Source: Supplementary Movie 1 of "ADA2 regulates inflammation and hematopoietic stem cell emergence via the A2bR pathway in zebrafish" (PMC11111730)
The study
The authors disrupt cecr1b, the zebrafish counterpart of human ADA2, with CRISPR-Cas9 to model the human disease DADA2, and examine blood cell formation, blood vessels and inflammation in the embryos.

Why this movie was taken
It is the control half of a pair, to be compared with a cecr1b-deficient embryo filmed the same way. The embryo is live, anaesthetised and mounted on its side in agarose. Tg(kdrl:GFP) labels endothelial cells (green). The single panel is a magnified area of the trunk, about three somites long; the paper's stills from these recordings mark the dorsal aorta and the posterior cardinal vein, and the authors focus on the ventral wall of the aorta. Spinning-disk confocal, 20X, stated as one image every 5 min from 30 to 36 h post fertilization; the file has only 48 frames, so the exact interval is unsure. No clock or scale bar is visible in the frames supplied.

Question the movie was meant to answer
What do the GFP-labelled cells in the ventral wall of the dorsal aorta do over this period in a control embryo?

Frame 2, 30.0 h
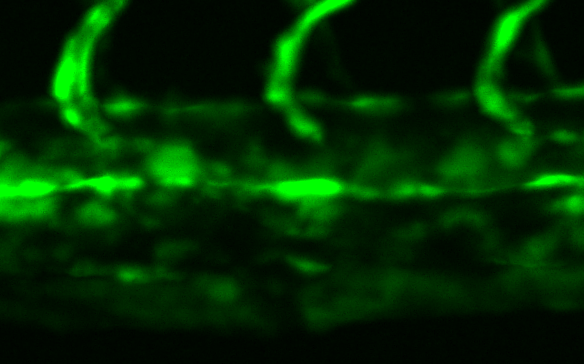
The trunk's main vessels are in place, and the aortic floor is mostly still flat endothelium, at about the age when blood stem cells begin to emerge in other zebrafish studies. kdrl:GFP marks the endothelial cells. Three intersegmental vessels rise from the dorsal aorta, whose thin roof and brighter floor enclose a dim lumen; the posterior cardinal vein lies below, its wall patchier and fainter.

Some floor cells are hemogenic endothelium. In earlier work, Runx1, induced downstream of Notch, drives these cells through the endothelial-to-hematopoietic transition: they contract along their edges, bow toward the space between artery and vein, round up and detach, while neighbours close the gap. Most then enter the vein and seed the caudal hematopoietic tissue. Flow and inflammatory signals tune this process. ADA2 breaks down extracellular adenosine, which can act through the A2b receptor, so this control shows how the floor behaves with cecr1b intact.

Now, most in-focus floor cells are long and spindle-shaped, joined by thin processes, as expected of endothelium under flow. One plump, rounded cell sits on the luminal side of the floor beside the first intersegmental vessel. It may be an early hemogenic cell, but a side-wall cell seen face-on is also possible. Fainter labelled cells below the floor cannot yet be called emerged stem cells.

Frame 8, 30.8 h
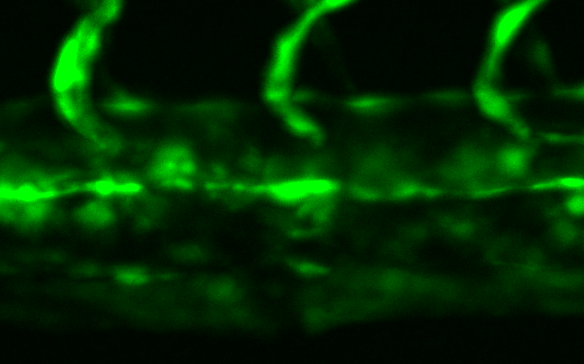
The rounded cell beside the first intersegmental vessel is reorganising from within while it stays in place. Its GFP is smooth for roughly the first half of the interval, then gathers into a bright central spot and ends as several lumps separated by dim gaps. The outline persists and the cell's mean GFP falls only by about 15%, so nothing disperses as it should if the cell were breaking up. Internal vacuoles are a likelier guess, since floor cells of about this age carry large internal membrane vesicles in other work [PMC11136496]. Division or apoptosis could also redistribute GFP, and no nuclear or death marker separates these. The cell has not bent toward the vein or detached, so the idea that it is an early hemogenic cell gains no support.

The floor beside it is faint and beaded, so whether the endothelium is continuous there cannot be judged. Below the third intersegmental vessel, another cell inside the aorta's outline becomes brighter and more compact, perhaps rounding up or shifting in depth. The long floor cells keep their spindle shape, so no emergence is visible yet.

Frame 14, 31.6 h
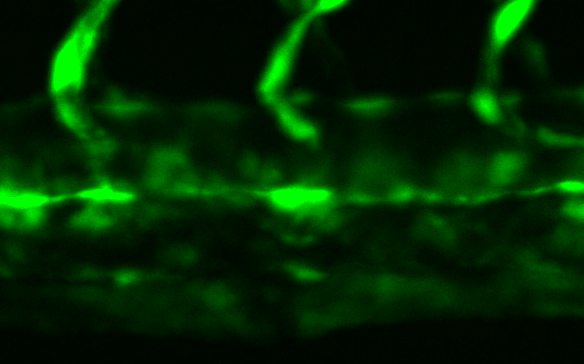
No cell is seen to leave the aortic floor. Below the second intersegmental vessel, one floor cell becomes about a tenth shorter and slightly thicker while keeping its thin links to neighbours. That could be early contraction of a hemogenic cell, but it has not yet clearly bowed toward the vein. The floor also drifts gradually toward the vein while the roof barely moves, so the lumen is perhaps widening a little under flow; a small tilt of the embryo could look similar.

The lumpy cell beside the first intersegmental vessel does not fall apart, which argues against apoptosis. Its GFP evens out within the first third of the interval but dims steadily, by about 40%, while its body opens into an arch. From its base a labelled strip extends along the floor toward the second vessel. A side-wall cell spreading onto the floor fits, though drift out of focus would also dim it. The compact cell below the third vessel likewise softens and broadens instead of rounding further, giving no support for emergence.

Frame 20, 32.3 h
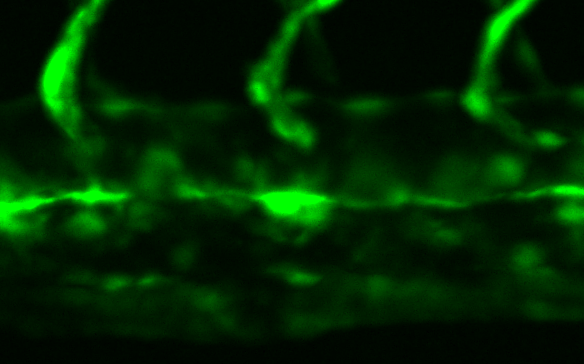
The floor cell below the second intersegmental vessel now looks like a possible candidate for the endothelial-to-hematopoietic transition. It gains a bulging belly toward the vein while its luminal face stays nearly level and thin processes still tie it to its neighbours. It does not shorten further along the floor, so ongoing edge contraction is not what these frames show. A dimmer labelled body with clefts has lain beneath this cell since the start, and much of the bulge is GFP brightening within that existing outline. The cell may be bending into this space, or a second cell underneath may be moving into focus; nothing has rounded up or detached.

Below the third vessel, a rounded labelled cell condenses over about 20-25 minutes from a faint patch lying on the row of labelled cells below the aorta, and stays. The floor above it shows no change at this point, so it more likely arose from that lower row or another depth than emerged from the floor.

In the first intersegmental vessel, the bright endothelial cell body extends toward the aorta, while the second vessel's base develops dim gaps, perhaps an opening lumen.

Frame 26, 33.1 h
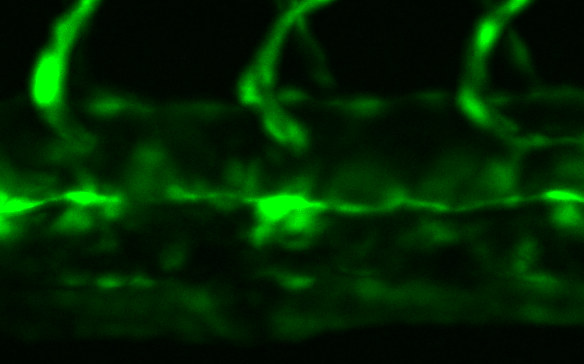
The candidate hemogenic cell below the second intersegmental vessel gains volume toward the vein without shortening along the aortic floor. Labelled material beneath it increases by about a quarter over the interval and reaches deeper, while the cell's length in the floor stays nearly constant. The smooth belly becomes uneven, with two lobes around a dimmer centre. These may be protrusions or folding membrane as the cell bends outward; in other zebrafish work, emerging cells bleb on this side and then extend large protrusions [PMC6105311]. A second cell underneath brightening or moving into the plane would look much the same. Thin processes still join the bright body to both neighbours and it has not detached.

Below the third vessel, the rounded cell beneath the aorta loses its compact shape about midway through, becoming fainter and irregular toward the row of labelled cells below. It may be spreading or migrating, or leaving focus; its fate is unresolved.

The bright cell in the first intersegmental vessel shortens into a compact oval, so its earlier extension toward the aorta was not sustained. Rounding before division is possible, but no split is visible. Beside the third vessel's base, a process lengthens along the aortic side wall, probably endothelial rearrangement.

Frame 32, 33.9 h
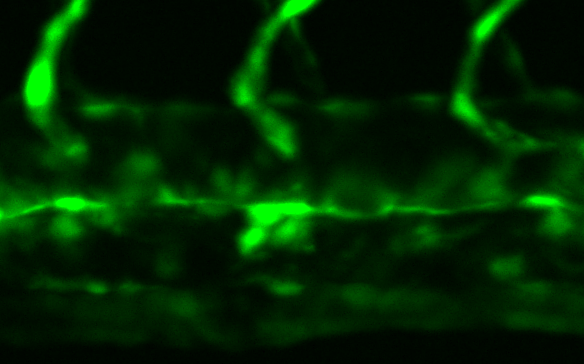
The candidate hemogenic cell below the second intersegmental vessel keeps pushing toward the vein, but it still has not left the aortic floor. Its uneven belly resolves gradually into two lobes: the one nearer the first vessel becomes bright and compact as it extends downward, while its partner stays dimmer. A flat, bright luminal strip still joins the neighbours, so the floor remains sealed. A single bending cell would probably concentrate its cytoplasm on the vein side this way. The dim clefts between strip and lobes could equally be boundaries between two or three cells, so my single-cell reading is less secure.

Under the floor below the first vessel, a broad, faint patch condenses late into a rounder body, perhaps a cell rounding up or coming into focus. The cell near the vein below the third vessel is compact again within about 20 minutes, making lasting spreading or loss unlikely.

The oval cell in the first vessel shows no split, giving no support for division. At that vessel's base, a faint loop condenses into a bright spot, probably local endothelial remodelling.

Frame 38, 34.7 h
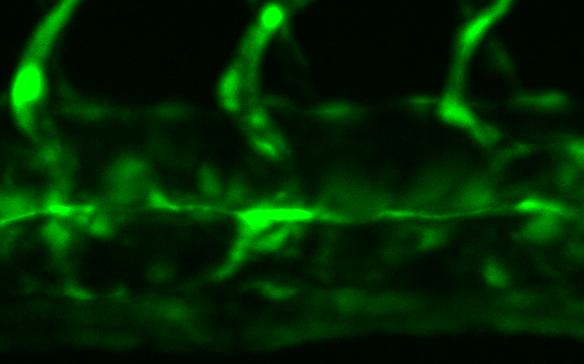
The candidate hemogenic cell below the second intersegmental vessel reaches toward the vein instead of rounding up. Within the first half of the interval, its bright lobe draws out into a tapering process that slants toward the first vessel, and by the end the tip nears the row of labelled cells below, probably a wall of the vein. The second lobe stays as a dimmer body under the bright strip, and labelled material beneath the floor falls by about a fifth as the lobe thins. In other zebrafish work, emerging cells extend large protrusions hours before they exit [PMC6105311], so the process fits emergence. A migrating neighbour or a vessel sprout fits it equally well, so it does not settle the cell's identity.

Beneath the first vessel, the compact cell under the floor brightens and becomes more angular, and late on a faint strand links it with a labelled cell in the lower row. It may be a motile cell making contact, or a venous sprout climbing beside the aorta; a depth shift could also reveal it.

The second vessel develops a dim core between two walls, strengthening the lumen reading, while a cell higher up rounds compactly, perhaps before division. The process beside the third vessel's base shortens, so its growth was not sustained.

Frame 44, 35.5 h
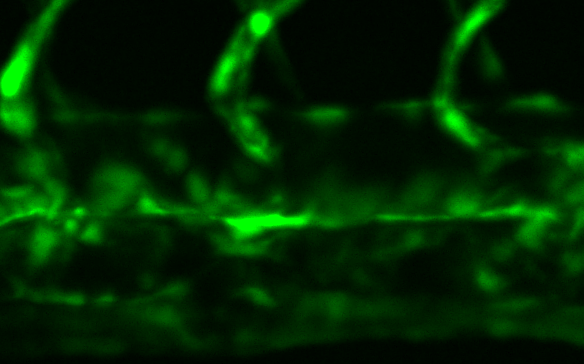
The process below the second intersegmental vessel breaks its link with the aortic floor. It thins to a fine thread reaching the lower row of labelled cells by about 35.2 h, then its upper part fades while its far end remains on that row. The floor cell meanwhile flattens: the material beneath it falls by about a third and its bright strip lengthens by about a tenth, the opposite of a cell leaving. The far end could be a pinched-off process, or belong to a neighbour that was crossing the gap. No rounded cell body is seen to pass along it, so emergence remains unsupported.

Beneath the first vessel, the compact cell under the floor is motile. Within about 15 minutes, by 35.0 h, it drops to roughly midway between floor and lower row, where it almost meets a labelled cell rising from the row; it then elongates back toward the aorta. That could be the amoeboid movement described for freshly emerged stem cells [PMC6105311], but it already lay below the floor at 30 h, so its exit was not filmed. The floor's bright tip beside it separates into a bead next to small rounded bodies, perhaps blebs, fragments or cut-through processes.

In the aortic side wall between the first two vessels, a faint cell rounds up from about 35.1 h and appears as two adjoining bodies at the end. This fits endothelial division, although two cells shifting depth could mimic it. The compact cell in the second vessel still has not split.

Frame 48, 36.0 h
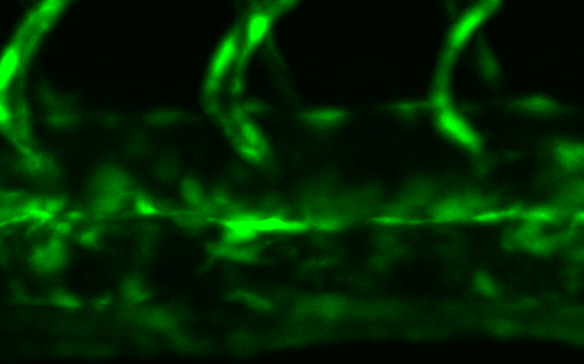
The aortic floor ends the recording with no cell clearly released. The candidate below the second intersegmental vessel stays lens-shaped and linked to its neighbours, while the body beneath it puts out short, changing processes. Without a marker such as Runx1 or cmyb, its hemogenic identity remains open. The window is also short: in other zebrafish embryos, filmed later at about 48 h, cells already cup-shaped took on average more than five hours to exit [PMC6105311].

The detached far end of the earlier process shortens along the lower row and fades. A rounded body appears there by the last two frames, perhaps that remnant pulling together, perhaps the small faint cell just above it. Beneath the first vessel, the motile cell bends into a hook around a dim space, then rounds again below the floor, so it is still changing shape but does not cross to the lower row. The beads beside it persist in nearly the same arrangement, favouring cell processes over dispersing fragments; the floor is too broken up there to call it sealed.

Between the first two vessels, the paired side-wall bodies move apart within about 15 minutes, then stop and fade. This strengthens the division reading, though depth drift could contribute to the dimming.

The first vessel's base finally shows two walls around a dim core, and the second vessel's core becomes clearer, so both are probably lumenizing, although no blood flow is visible.

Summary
The aorta's endothelium carries blood while some of its floor cells, known from other work to be hemogenic, contract, bend outward and leave as blood stem cells. Here kdrl:GFP shows a floor that remodels but releases no clearly traceable cell. At 30 h most in-focus floor cells are flat spindles. The cell below the second intersegmental vessel shortens by about a sixth by 31.6 h, then holds its length while labelled material beneath it grows and forms lobes (32.3–33.9 h), partly within the outline of a dimmer body already there. By 34.7 h a process reaches nearly to the row of labelled cells below. Around 35.2–35.5 h it loses its link to the floor, its far end stays on that row, and the floor cell flattens and lengthens again. Beneath the first vessel, a labelled cell already under the floor at 30 h drops about halfway to the lower row by 35.0 h, then moves back and changes shape. The floor shows no obvious lasting breach at the candidate, but its faint or beaded stretches leave the seal unproven. Meanwhile a side-wall cell probably divides (35.1–35.7 h), dim cores in the first two intersegmental vessels suggest lumens, and the aorta seems to deepen.

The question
The movie answers this partly. Most floor cells stay elongated and linked to neighbours. One cell, or a small overlapping group, shortens slightly (31.6 h), bulges (33.1 h), sends out a process (34.7 h), then flattens back into the floor without it (35.5–36.0 h). Bulge and process resemble endothelial-to-hematopoietic transition, in which large protrusions precede exit [PMC6105311], but sustained contraction and detachment are not seen, and a neighbour or sprout could explain the process. The supplement describes emerging stem cells; the motile cell under the first vessel may be one, but its exit was not filmed. Slow timing also matters: cup-shaped cells took on average over five hours to exit in embryos filmed at about 48 h [PMC6105311]. It is unsure whether the lower row is the vein's near or far wall, because the gap above it is nearly as deep as the aorta at 30 h; cells in that gap may lie beside or in the vein. Without a hematopoietic marker, one control cannot establish normal emergence or show what cecr1b loss changes.

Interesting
First, the aorta's roof-to-floor distance grows by roughly a quarter, while the distance from floor to lower row changes little. Flow-driven widening or growth could do this, and the zebrafish aorta is reported to widen from about 24 to 32 µm between 24 and 42.5 h [PMC8085226]. My confidence is moderate, because tilt could mimic it. Measuring cross-sections in z-stacks, with and without reduced heartbeat, would test it.

Second, the long process below the second vessel forms and separates within roughly an hour or two, leaving its far end behind. It could be exploratory contact, an aborted exit or a neighbouring cell crossing the gap. I am confident of the change, but not of its owner. Mosaic membrane labelling, with runx1 or cmyb reporters, would identify it; laser-ablating the contacted wall would test whether contact matters.

Third, the cell beneath the first vessel moves about a quarter of the gap in about 15 minutes, then reverses. I am fairly confident of the movement, but not of its identity as a stem cell, sprouting vein cell or side-wall cell. Photoconverting floor cells before 30 h, with a runx1 or cmyb reporter, would show whether it came from the floor.

Fourth, a side-wall cell rounds, pairs and separates, suggesting that dividing endothelium adds cells while the wall remodels. My confidence is moderate, since two cells shifting depth remain possible. An endothelial nuclear reporter would show mitosis.

